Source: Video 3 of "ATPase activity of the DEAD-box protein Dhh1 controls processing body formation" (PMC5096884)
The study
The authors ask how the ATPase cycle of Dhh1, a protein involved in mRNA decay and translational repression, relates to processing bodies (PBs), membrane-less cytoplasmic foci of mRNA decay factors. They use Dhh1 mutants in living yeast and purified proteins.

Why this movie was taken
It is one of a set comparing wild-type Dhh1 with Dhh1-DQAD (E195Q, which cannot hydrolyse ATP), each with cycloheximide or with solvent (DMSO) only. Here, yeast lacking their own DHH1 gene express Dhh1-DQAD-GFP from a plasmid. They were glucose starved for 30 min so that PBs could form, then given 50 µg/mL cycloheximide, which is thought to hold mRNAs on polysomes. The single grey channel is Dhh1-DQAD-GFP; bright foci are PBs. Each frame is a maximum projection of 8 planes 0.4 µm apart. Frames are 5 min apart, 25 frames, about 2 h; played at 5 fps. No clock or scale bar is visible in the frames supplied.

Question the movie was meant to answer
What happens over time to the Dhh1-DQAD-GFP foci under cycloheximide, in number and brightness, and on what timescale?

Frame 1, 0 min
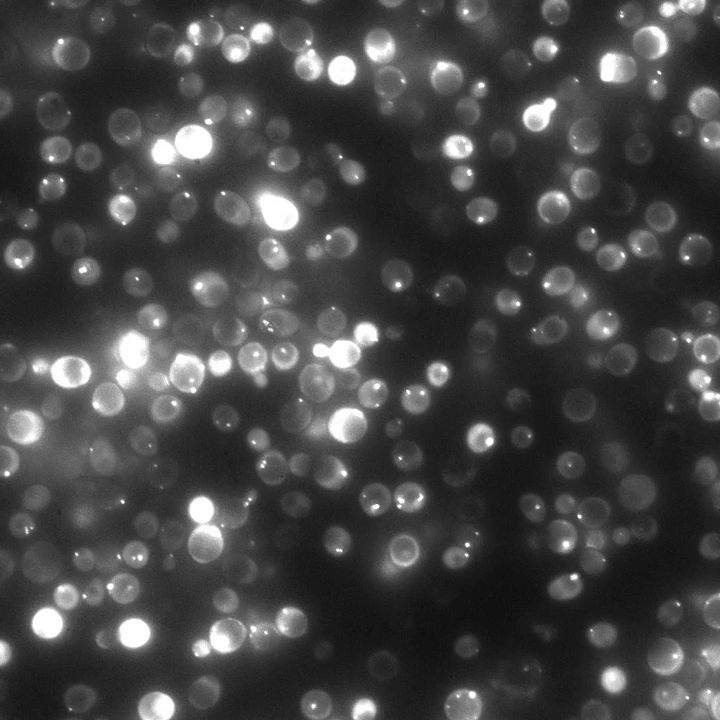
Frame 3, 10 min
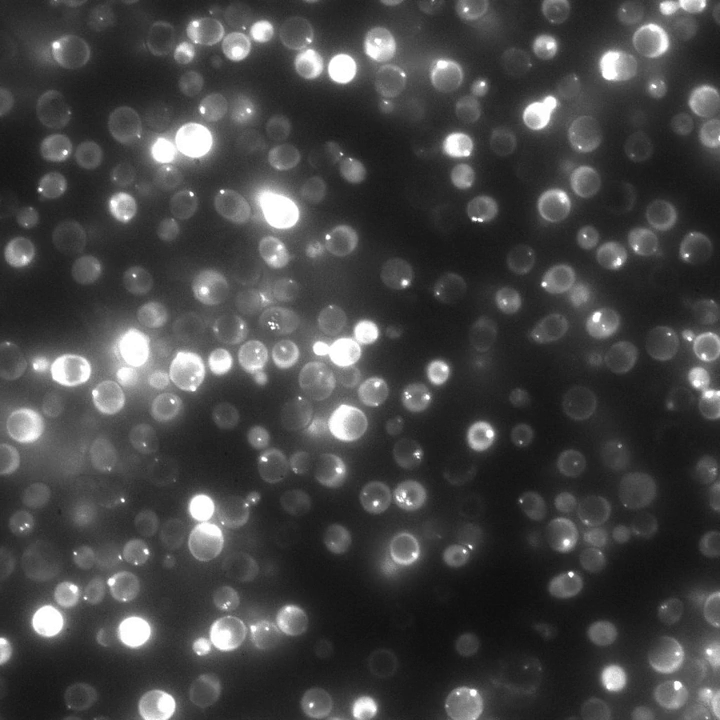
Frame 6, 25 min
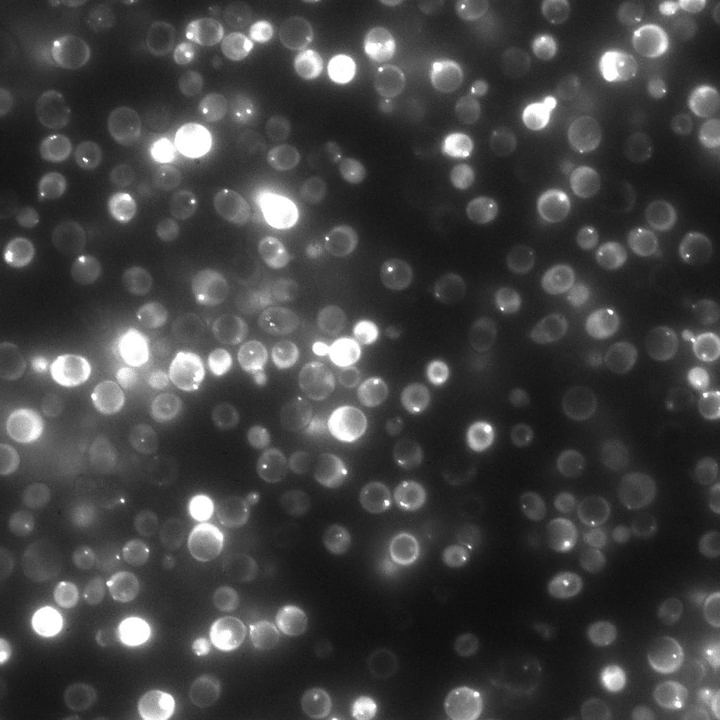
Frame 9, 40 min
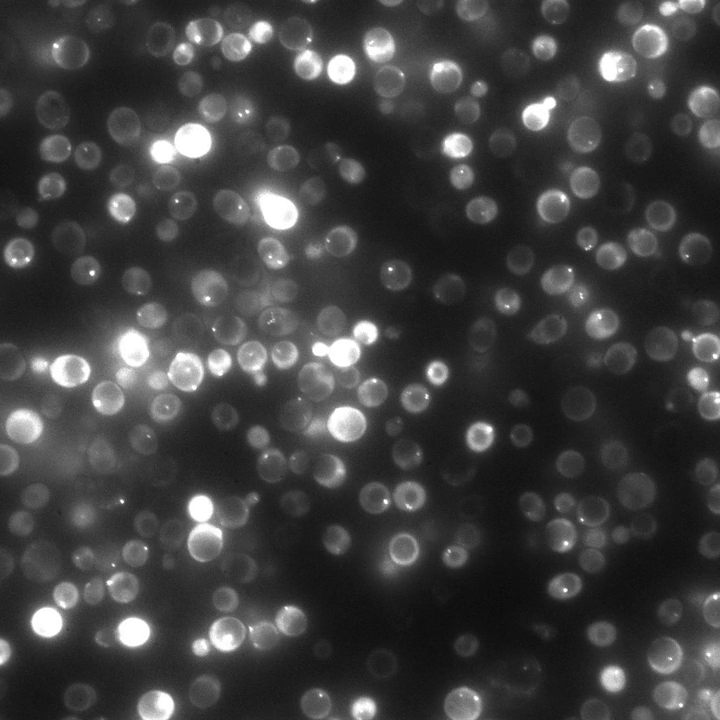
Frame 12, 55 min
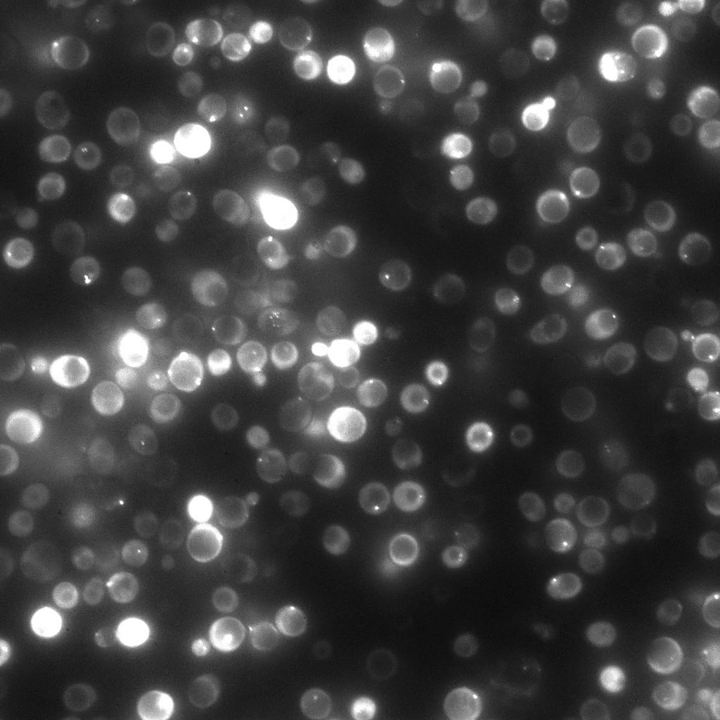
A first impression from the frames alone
A bright rim body vanishes in one step and does not return. Seen: this cell keeps a prominent rim body through 45 min, lacks it at 50 min, and shows no comparable focus in any later frame to 120 min, while its diffuse signal stays similar. Note 4 favoured exit from the imaged depth. Bodies in other cells that leave view often return within one to three frames, so absence over about 15 frames weakens that reading. Inference: some Dhh1-DQAD bodies may be lost all at once after a long stable period, by sudden dissolution, fragmentation or capture into the vacuole, and not by steady loss of molecules. If so, the population decline mixes abrupt whole-body loss with gradual shrinkage, and hydrolysis could set a triggering step as well as a release rate.

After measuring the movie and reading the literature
A bright body disappears between two frames
In one yeast cell a bright RNA-protein body lasts through 45 minutes of drug treatment, is gone in the next picture 5 minutes later and is not seen again, but equally sudden losses are just as common in an undrugged control movie, so it may have dissolved or simply moved out of view.

Processing bodies should shrink when cycloheximide holds mRNA on ribosomes, and Dhh1 that cannot hydrolyse ATP slows this. The first reader picked one body that seemed to vanish whole.

What cannot be tested comes first: without full depth, a vacuole dye or a second marker, dissolution, exit and vacuolar capture cannot be separated in this cell.

The sight itself is real. The body is on the left side in 10 of 10 frames to 45 min and in 0 of 15 later frames. A fit that ignores clipped pixels shows no decline beforehand, though 5-23 pixels are clipped throughout. The whole field shows no drift, brightness or focus jump then. But the cell itself changes: its body-free half is least like the previous frame at frames 9-11, and its dark, vacuole-like area refills from frame 10. That fits a roll or internal shift that carries the body out of the 2.8 um slab.

Signal balance does not decide. Diffuse signal rises 4.3%, the 92nd percentile of 124 cells, and dissolution would predict only about one SD. Whole-cell signal is kept.

Controls cut both ways. Losses of any kind are permanent in 18 of 40 events here and in 4 of 39 in DMSO, as slow drug-driven clearance predicts. A strict rule that recovers the target finds 6 events in 140 cell-frames here, 0 in 89 for mutant DMSO and 3 in 174 for wild-type DMSO (p=0.07 against pooled DMSO). Yet viewed one by one, only 2 of these 6 fall almost to baseline in one interval, against 3 of 3 in wild-type DMSO, where bodies should persist; one of those cells shows bright foci again some 10 frames later. Clean abrupt loss is thus no commoner with the drug: 2/140 against 3/263. I give dissolution 45% and exit or roll 40%.

The wider reading, that the population mixes abrupt and gradual loss with hydrolysis as trigger, is not supported. Of 46 clean losses 25 are gradual, and the step share is the same in wild type under the drug (8/46, 4/25, p=1).

The paper reports and plots the slow mean decline; its own mutant crop shows a large body dimming gradually. P bodies can dissolve in under 2 min in hexanediol, so fast loss would be physically ordinary. What is left as new is one cell's description, with one movie per condition. Value is low.

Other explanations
Exit from the 2.8 um slab or cell roll/internal rearrangement (about 40%). For: interior pattern changes exactly at frames 9-11; short exits are common (14/140 here, 24/263 DMSO); the DMSO rate alone predicts 1.6 of the 6 strict events; a DMSO cell lacks its bright body for about 10 frames before bright foci are seen again (cell 38). Against: the target body never left view in frames 1-10; 15-frame absence is rare. Capture and dispersal in the vacuole (about 8%): the dark area brightens, but this started before the loss and also happens at other times; no marker. Break-up into pieces too small to see (about 7%): seen in cell 24 before its loss, not in the target. A fast gradual decline under 5 min cannot be told from a step. Bleaching, drift, focus jump: excluded as whole-field causes.

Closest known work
Nearest: PMC5096884 (source, opened): same bodies, mutant and drug, population decline. PMC6366900 (opened, selected passages): repeats cycloheximide disassembly in dhh1-DQAD with Dcp2-mCherry, 5-min frames, single plane, foci per cell; no single-body steps in the passages read. PMC4522596 (opened, selected passages): Lsm4 P bodies disassemble under cycloheximide, and hexanediol dissolves yeast P bodies in under 2 min, so loss inside 5 min is physically possible; wild-type Dhh1. PMC5014549 (opened, selected passages): stress granules disassemble in a narrow window, breaking into smaller foci; different granule. PMC9019020 (opened, selected passages): Sbp1 promotes P-body disassembly; foci counts. Left as new: only the single-cell description of one abrupt loss, which controls also show.

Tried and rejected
Diffuse rise as proof of dissolution: 92nd percentile, low power, and ranks over eight step-like cells run from 0.13 to 0.92. Automated 'step' class (8/99 cells here, 0/80 mutant DMSO, p=0.009; 4/130 wild-type DMSO, p=0.13): thresholds chosen after looking, and most of the eight shrink, flicker or leave a residue by eye. Strict-event excess over pooled DMSO: 6/140 against 3/263, p=0.07, and 4 of the 6 were not clean single steps. Hydrolysis as trigger: step share the same in mutant and wild type under the drug (8/46, 4/25, p=1). A focus jump behind Video 2's three losses, which all fall at frames 6-7, was tested and not found; frame 7 is the first the rule can score. Body passing into the touching upper-right cell: a small focus there at frames 17-19 only.

